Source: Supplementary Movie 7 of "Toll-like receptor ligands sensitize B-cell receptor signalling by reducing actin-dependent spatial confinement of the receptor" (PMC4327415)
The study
The authors track single B-cell antigen receptors (BCRs) in the plasma membrane of mouse splenic B cells, and test how Toll-like receptor ligands and the actin cytoskeleton affect their motion.

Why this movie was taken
It belongs to a test of RhoA, a GTPase that stabilises actin filaments. B cells were cultured overnight with BAFF (survival cytokine) plus LPS (Toll-like receptor 4 ligand), then incubated 2-3 h with a cell-permeable RhoA activator; untreated or DMSO cells were the comparison. The file appears to show the activator-treated condition only, but no label confirms this. Bright spots are quantum dots (655 nm) bound through Fab fragments to surface IgM-containing BCRs, labelled sparsely. Cells sit on anti-MHCII-coated coverslips; the coverslip-facing side is imaged by epifluorescence. Left: apparently the raw image; right: the same field with computed positions and tracks. In the paper's figures cyan means free motion and red confined; here the colours are cyan and blue, and blue is not explained. About 33 frames per second, nominally 10 s; no clock or scale bar.

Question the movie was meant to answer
How do individual BCRs move on LPS-cultured B cells when RhoA is activated?

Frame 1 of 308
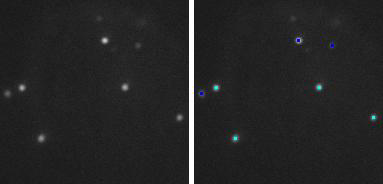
Each bright spot is a quantum dot carried by a Fab fragment on an IgM-containing BCR, so it reports where one receptor, or a small receptor cluster, sits in the membrane of a living B cell. The BCR is a membrane antibody paired with the signalling chains Igα and Igβ. It drifts laterally in the lipid bilayer, but the actin meshwork just beneath hinders it, with membrane proteins tethered to actin acting as posts and fences.

In other work, Toll-like receptor signalling promotes actin turnover through the filament-severing protein cofilin, loosening these barriers and freeing the BCR [PMC5595841]. Active RhoA should push the other way: through its effectors, ROCK (via LIM kinase, which inhibits cofilin [PMC8076898]) and formins, it favours stable filaments. The test is whether RhoA activation re-confines receptors on LPS-cultured cells.

At this moment seven receptors are being followed, well separated as sparse labelling intends, and a few fainter dots remain untracked. The dimmer dots probably lie slightly out of focus, so brightness is no count of receptors. The membrane itself is unlabelled, but a very faint rounded haze, probably autofluorescence plus out-of-focus dots, suggests that most of these receptors share one cell, with those on the left at or just outside the rim of its body. The tracking software already splits the receptors into two marker classes, but one still frame cannot show whether any receptor is free or confined.

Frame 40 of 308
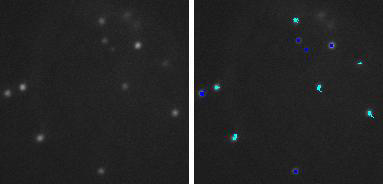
Over about 1.2 s the receptors are already behaving differently from one another, though none travels far. The two best-fixed ones, both of the blue-marked class, stay put, as expected of a BCR held by the actin-based cortex, although a quantum dot stuck to the coverslip would look the same. Other receptors jiggle in small patches. The central one steps aside around frame 33 and is back by frame 40, while the rightmost drifts away, partly returns and drifts again. Because neighbours stay still, stage drift cannot explain these moves. Thermal motion within membrane compartments probably can, but returning by chance is also possible in so short a time. The leftmost blue-marked receptor shifts and returns, so that class is not simply immobile.

Dots dim and recover in place, and the leftmost vanishes briefly, which fits quantum-dot blinking. The dimness I attributed to focus is therefore probably partly blinking, and newly tracked dots need not be newly arrived receptors.

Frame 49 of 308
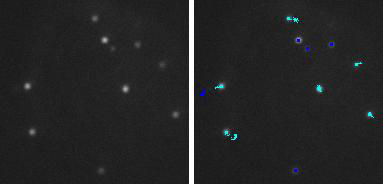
Several BCRs now leave the small patches they had been exploring, within about a quarter of a second. The lower-left receptor steps away first, mostly between frames 41 and 46, and then slows nearby; the top one follows after frame 45. The left cyan-marked receptor heads the opposite way, so neither stage drift nor one shared flow explains these moves. They fit receptors slipping through gaps in the actin-based fence, but ordinary Brownian motion also produces such runs, and these few steps cannot separate the two.

The central receptor, also cyan-marked, keeps wandering within its patch, while several blue-marked receptors hold still. Cyan therefore includes the travellers but does not guarantee travel. The leftmost blue-marked receptor creeps toward its neighbour, then fades out by frame 49, probably by blinking.

Some receptors thus remain mobile in what is presumably RhoA-activated membrane; whether fewer do so than without activator needs the comparison cells.

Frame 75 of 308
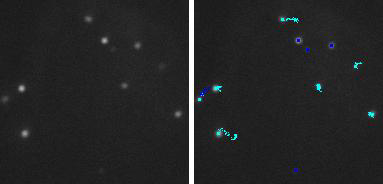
The lower-left BCR now moves in bursts: it lingers near its new patch until about frame 58, steps away again by frame 66, then slows. That pause-and-step pattern is what hopping between actin-fenced compartments would produce, though one receptor over 0.8 s could do it by Brownian chance. The top receptor drifts back before moving farther out, and the left cyan-marked receptor reverses much of its earlier run. These reversals argue against steady transport by motors or cortical flow and favour thermal diffusion.

The leftmost receptor reappears beside its neighbour, goes dark, then returns farther away, now marked cyan. If it is the same receptor, it travelled while unseen, and its marker class can change; a different receptor could also have lit up there.

The central and rightmost receptors still roam small patches, and the other blue-marked ones hold position. The lowest blinks in place, as a quantum dot on a confined receptor, or stuck to glass, would.

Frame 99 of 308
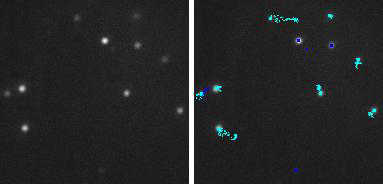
The central BCR, which had roamed one small patch since the start, now edges out of it: it stays within its old range until about frame 87, then shifts steadily to one side through frame 99. A wait of over 2.5 s followed by an exit within about 0.4 s is what a leaky actin fence would allow, although the step is short and the receptor may yet return. If RhoA is active here, the cortex it stabilises still lets some receptors wander.

The top receptor keeps working outward with small setbacks. The lower-left one doubles back before reaching a little farther, and the left cyan-marked one steps aside and returns, again fitting diffusion. The leftmost receptor drifts back toward its earlier path, making it likelier, though not certain, to be the same molecule.

The fixed blue-marked receptors hold position. The brightest dims sharply and recovers in place, and the lowest switches off and on, which suggests each carries one or very few quantum dots. A spot near the top lights up at frame 87 within a spot's width of where one shone at frames 58 to 69, so it is probably the same receptor ending a dark spell of about half a second by blinking or refocusing, not a new arrival.

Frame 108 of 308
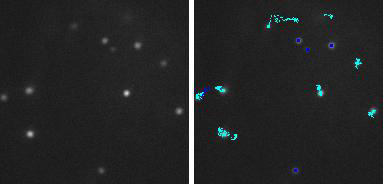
The mobile BCRs keep taking short runs that turn or reverse, as thermal diffusion would. The top receptor, which had worked outward roughly in one line, turns almost at a right angle, stepping quickly by frame 102 and more slowly after. A barrier in its path could deflect it, but so could chance.

The lower-left receptor holds still until about frame 103, then backtracks over its own path. Its left neighbour runs a similar way, just past its previous range, while the leftmost moves oppositely toward the field edge. That opposite motion, and the steadiness of the fixed receptors, argue against drift. The central receptor stays in its new position, modestly strengthening the case for a step between compartments.

The recently lit spot near the top shifts sideways, fades and loses its marker by frame 107; it probably leaves focus or blinks, so loss of tracking need not mean internalisation. Among the fixed receptors, the lowest brightens and a faint one reappears in place, which fits blinking.

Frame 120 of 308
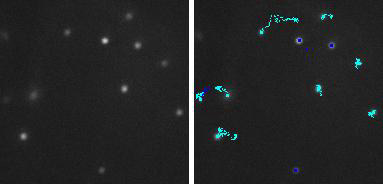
The central BCR returns to its original patch between frames 108 and 114 and stays there. Its excursion was therefore brief and does not mark a lasting step between compartments. A flexible tether or shallow barrier could allow such a return, as could chance.

Other receptors gain new ground. The lower-left one retraces its path, then passes its old boundary, moving fastest between frames 114 and 116 before pausing. The top receptor continues on its new diagonal course, blinking off at frame 116. The left cyan-marked receptor extends its track in a different direction, again fitting independent diffusion. Its spot spreads and blurs by frame 120 while others stay sharp, just as it reaches the rim of the faint haze that marks the cell body. It has probably moved onto membrane that curves up from the coverslip, though local lifting or a second overlapping dot is possible.

The spot near the top right regains its marker close to where it faded, arguing against internalisation. Blue-marked receptors hold position, some still flickering, so mobile and immobile receptors coexist in this field.

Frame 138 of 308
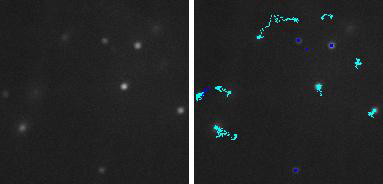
Some travelling BCRs now linger while others open new ground, so mobility varies over time within single receptors. Over about half a second, the top receptor takes one short step by frame 123, then mostly hovers there. The leftmost fills in a small patch instead of extending its run. Transient trapping by actin-linked barriers would produce such pauses, but Brownian motion can too. The lower-left receptor turns and moves past its previous range, chiefly between frames 123 and 129, then slows. The rightmost and central ones keep roaming their patches.

The left cyan-marked receptor widens into a blur at the rim of the cell body without travelling far, so it is leaving the focal plane. The lower-left one softens only slightly, so the cause is probably local: a receptor climbing the cell's curved side, or a small part of the membrane lifting from the coverslip. The brightest blue-marked receptor dims twice without moving, again fitting blinking. By frame 138 the tracked spot near the top right is dark and a diffuse one glows farther right. At frame 135 the first is still sharp while the second is already faintly present, so this is not one receptor jumping.

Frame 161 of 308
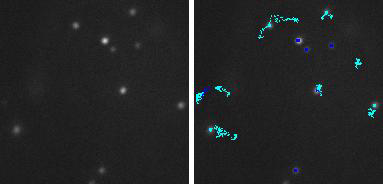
Several BCRs resume moving after pausing, so the pauses are temporary. The top receptor, hovering until now, dims and then backtracks along its own diagonal path, mainly between frames 149 and 157, which weakens any idea of directed transport. The lower-left one stays put until frame 146, steps beyond its range by frame 153, then pauses again. This pattern, now repeated, suits transient trapping by an actin-linked fence but still does not prove it. The rightmost crosses its patch, doubles back and leaves it by frame 161, while the central one blinks off around frame 153 and ends at the patch's edge.

The lower-left spot regains brightness and some sharpness while its blurred left neighbour becomes a wide, faint glow that starts to creep along the rim of the cell body. A moving glow beside a sharp spot fits one receptor diffusing up the curved side of the cell better than a whole patch of membrane lifting. The receptor near the top right reappears beside its old track after a long dark spell, again arguing against internalisation. Another spot enters at the bottom edge, probably by diffusion. The fixed blue-marked receptors flicker in place.

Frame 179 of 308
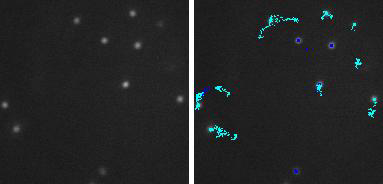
Over about half a second the BCRs mostly move within ground they already know, with one clear exception. The rightmost receptor, having left its patch, steps farther out by frame 164 and again by frame 173, pausing after each step. The top receptor continues its backtrack to the bend in its path, mainly by frame 167, then dithers there. The lower-left one lingers, and the leftmost reappears just beyond its earlier track and stays close. Leaky actin barriers or chance could explain this mix.

The central receptor nearly vanishes at frame 164, recovers in place at its patch's edge, then crosses the patch between frames 173 and 179. Its current segment appears blue-marked despite this movement, so marker class probably belongs to track fragments, not whole receptors.

Among the fixed receptors, one brightens in place while the bright one's close neighbour goes dark, probably by blinking. A faint tracked spot near the top right probably came into focus from the earlier diffuse glow.

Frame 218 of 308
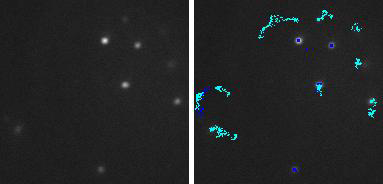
Most mobile BCRs keep exploring locally over this 1.2 s. The rightmost receptor stays about a second in a new small patch beside its old one, the clearest sign here of a hop between actin-fenced compartments, though chance remains possible. The lower-left receptor also lingers in place. The top receptor reverses again, running back down its diagonal path by frame 192 before fading, which further favours diffusion over transport. The receptor near the top right pushes just past its range by frame 218 while dimming. The leftmost enters new ground on a blue-marked segment, then fades. The left receptor's wide glow slides a little farther along the rim of the cell body until about frame 200, then becomes too faint to follow.

The lowest receptor, until now as steady as the other fixed ones, starts shifting by a small fraction of its spot size from about frame 180, first to one side and by frame 203 to the other. The spot looks stretched along that line at frames 193 to 199, so two closely spaced quantum dots blinking in turn is a likely cause; a tethered BCR that begins to jiggle is the alternative. The bright receptor's neighbour flashes on and off at one position, confirming blinking.

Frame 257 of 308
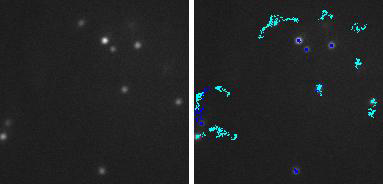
The lower-left BCR, which had lingered for over a second, leaves on its longest sustained run so far. It dims around frame 227, then steps outward toward the field edge, mainly between frames 231 and 251, before slowing. Meanwhile the leftmost receptor reappears at the edge and by frame 257 has shifted inward toward it, so one shared flow cannot explain both. Escape from a compartment fits, as does a lucky diffusive run. A diffuse dot flits about beside the lower-left receptor between frames 223 and 235, jumping much farther per frame than any tracked receptor; it is probably an unbound quantum dot in the medium.

The rightmost receptor nearly stops. Its frame-to-frame steps fall to about a third of their earlier size while its spot stays bright, so it is not merely fenced in but probably bound to something fixed, such as the actin cortex. The central one darts across its patch by frame 225 and returns by frame 231, so it is mobile but still confined. The top receptor re-lights and wanders near the old bend in its path; the one at the upper right edge extends its range, then goes dark. From about frame 236 a wide, faint glow lies again on the left rim of the cell body, probably the left receptor still out of focus.

The lowest receptor keeps switching between two close positions, as two alternating dots or a jiggling BCR would. Other blue-marked receptors blink in place.

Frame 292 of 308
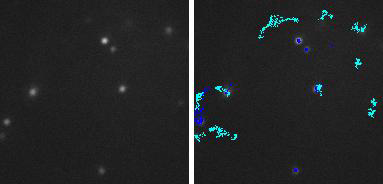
The left cyan-marked BCR, which had faded as a broad blur, probably returns to the focal plane. The wide, faint glow already lying on the left rim of the cell body brightens after frame 263, slides back along the rim toward that receptor's old track and tightens into a sharp spot on it by about frame 290. Blinking would neither sharpen a spot nor move it. Because the glow travels along the rim while neighbours stay sharp, a receptor diffusing down the curved side of the cell fits better than membrane settling back onto the coverslip. A different receptor could also have arrived. The new segment is blue-marked, so class again need not follow the receptor.

The leftmost receptor moves inward until about frame 267, runs to the field edge by about frame 275 and is back inside by frame 292. The lower-left one lingers in a small patch, dimming. The central one crosses its patch and nudges just past its boundary.

The rightmost receptor stays nearly still until about frame 285, about 2 s after it slowed, then begins to step again before almost vanishing. Arrest followed by release suits temporary binding to the cortex better than a fence alone. The upper-right receptor re-lights within its range, while a fixed blue-marked one goes dark, probably by blinking.

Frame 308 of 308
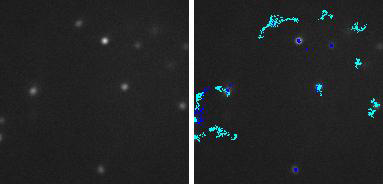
The BCR population ends the movie as it began, with fixed, locally roaming and farther-travelling receptors side by side. The rightmost receptor, mobile again, re-lights by frame 295, leaves its second patch outward by frame 303 and has come only partly back by frame 308. Its long stay there was therefore a temporary arrest, not permanent anchoring. The central receptor stays within its patch, and the top one re-lights on its earlier path and ends near the old bend, so it probably never left.

The leftmost receptor goes dark, then reappears at the field edge on a cyan-marked segment. The upper-right one fades as a blur shifting past its range, probably leaving focus, while the recently refocused left receptor only jiggles. Fixed receptors blink in place.

If RhoA is active here, it leaves some receptors mobile; whether it increases confinement requires the comparison cells and many more tracks.

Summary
Surface BCRs diffuse in the B-cell membrane by thermal motion, hindered by the actin meshwork beneath; active RhoA is expected to stabilise that meshwork. Quantum dots mark single receptors or small clusters, most of them apparently on one cell whose rounded body shows as a faint haze. Over about 9.3 s, behaviours stayed mixed. Two upper blue-marked receptors held position throughout while blinking; the lowest did until about 5.3 s, then switched between two close positions, perhaps two dots. The central receptor roamed one small patch, leaving briefly at about 3 s and returning by 3.6 s. It stepped far enough each frame that free diffusion would have carried it much farther, so it was truly confined. The rightmost kept to one patch until about 4.8 s, moved to an adjoining one, nearly stopped from about 6.6 to 8.6 s, then moved again. The top receptor travelled outward until about 4.2 s, then doubled back; its wandering over the whole movie fits free diffusion. The lower-left one alternated pauses and steps, with its longest run at about 7–7.6 s. Receptors moved in different, often reversing directions, arguing against drift or shared flow.

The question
The movie answers partly. If this cell received the activator, its BCRs are heterogeneous: some fixed, some roaming small patches, some travelling farther. Frames 75, 138, 218 and 308 show this, so RhoA activation does not immobilise every receptor. Nor does this field look re-confined beside the paper's other example movies. Receptors wandered farther than about one spot radius in roughly 40% of one-second stretches, here and in the LPS movie, but in under 10% in the BAFF-only and cofilin-blocked movies. This is one field per condition with about twenty track pieces here (95% range about 20–65%), the condition is unconfirmed, and there is no DMSO movie, so a modest effect could be missed. Blue is probably the confined class, since it dominates those two confined movies, but class changes between segments of what is probably one receptor. Fixed dots could include some stuck to glass, and in other work bulky quantum dots themselves slow BCRs and alter their switching [PMC5595841].

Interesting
First, the rightmost receptor arrests and is released: its steps fall to about a third of their earlier size around frames 220–284, then recover. Simulated free diffusion at its earlier rate never kept it this still. Temporary binding to the cortex, or the dot catching on the glass, could explain it; moderate confidence in the arrest, low in its cause. Small-dye labels with labelled actin would test it.

Second, mobility seems to change within other receptors: the lower-left one lingers for over two seconds before its long run (frames 150–231), tighter than free diffusion at its earlier rate would keep it. Transient binding, or barriers opening, could explain this; moderate confidence. Hidden-state analysis of many tracks, with and without ROCK inhibition, would test this.

Third, the left receptor blurs at the rim of the cell body by frame 120, creeps along it as a wide glow, is lost around frames 205–235, and a glow slides back and sharpens by frame 290. It probably diffused up the cell's curved side and returned, though identity is uncertain. Three-dimensional tracking with a membrane dye would show whether such height changes distort apparent mobility.

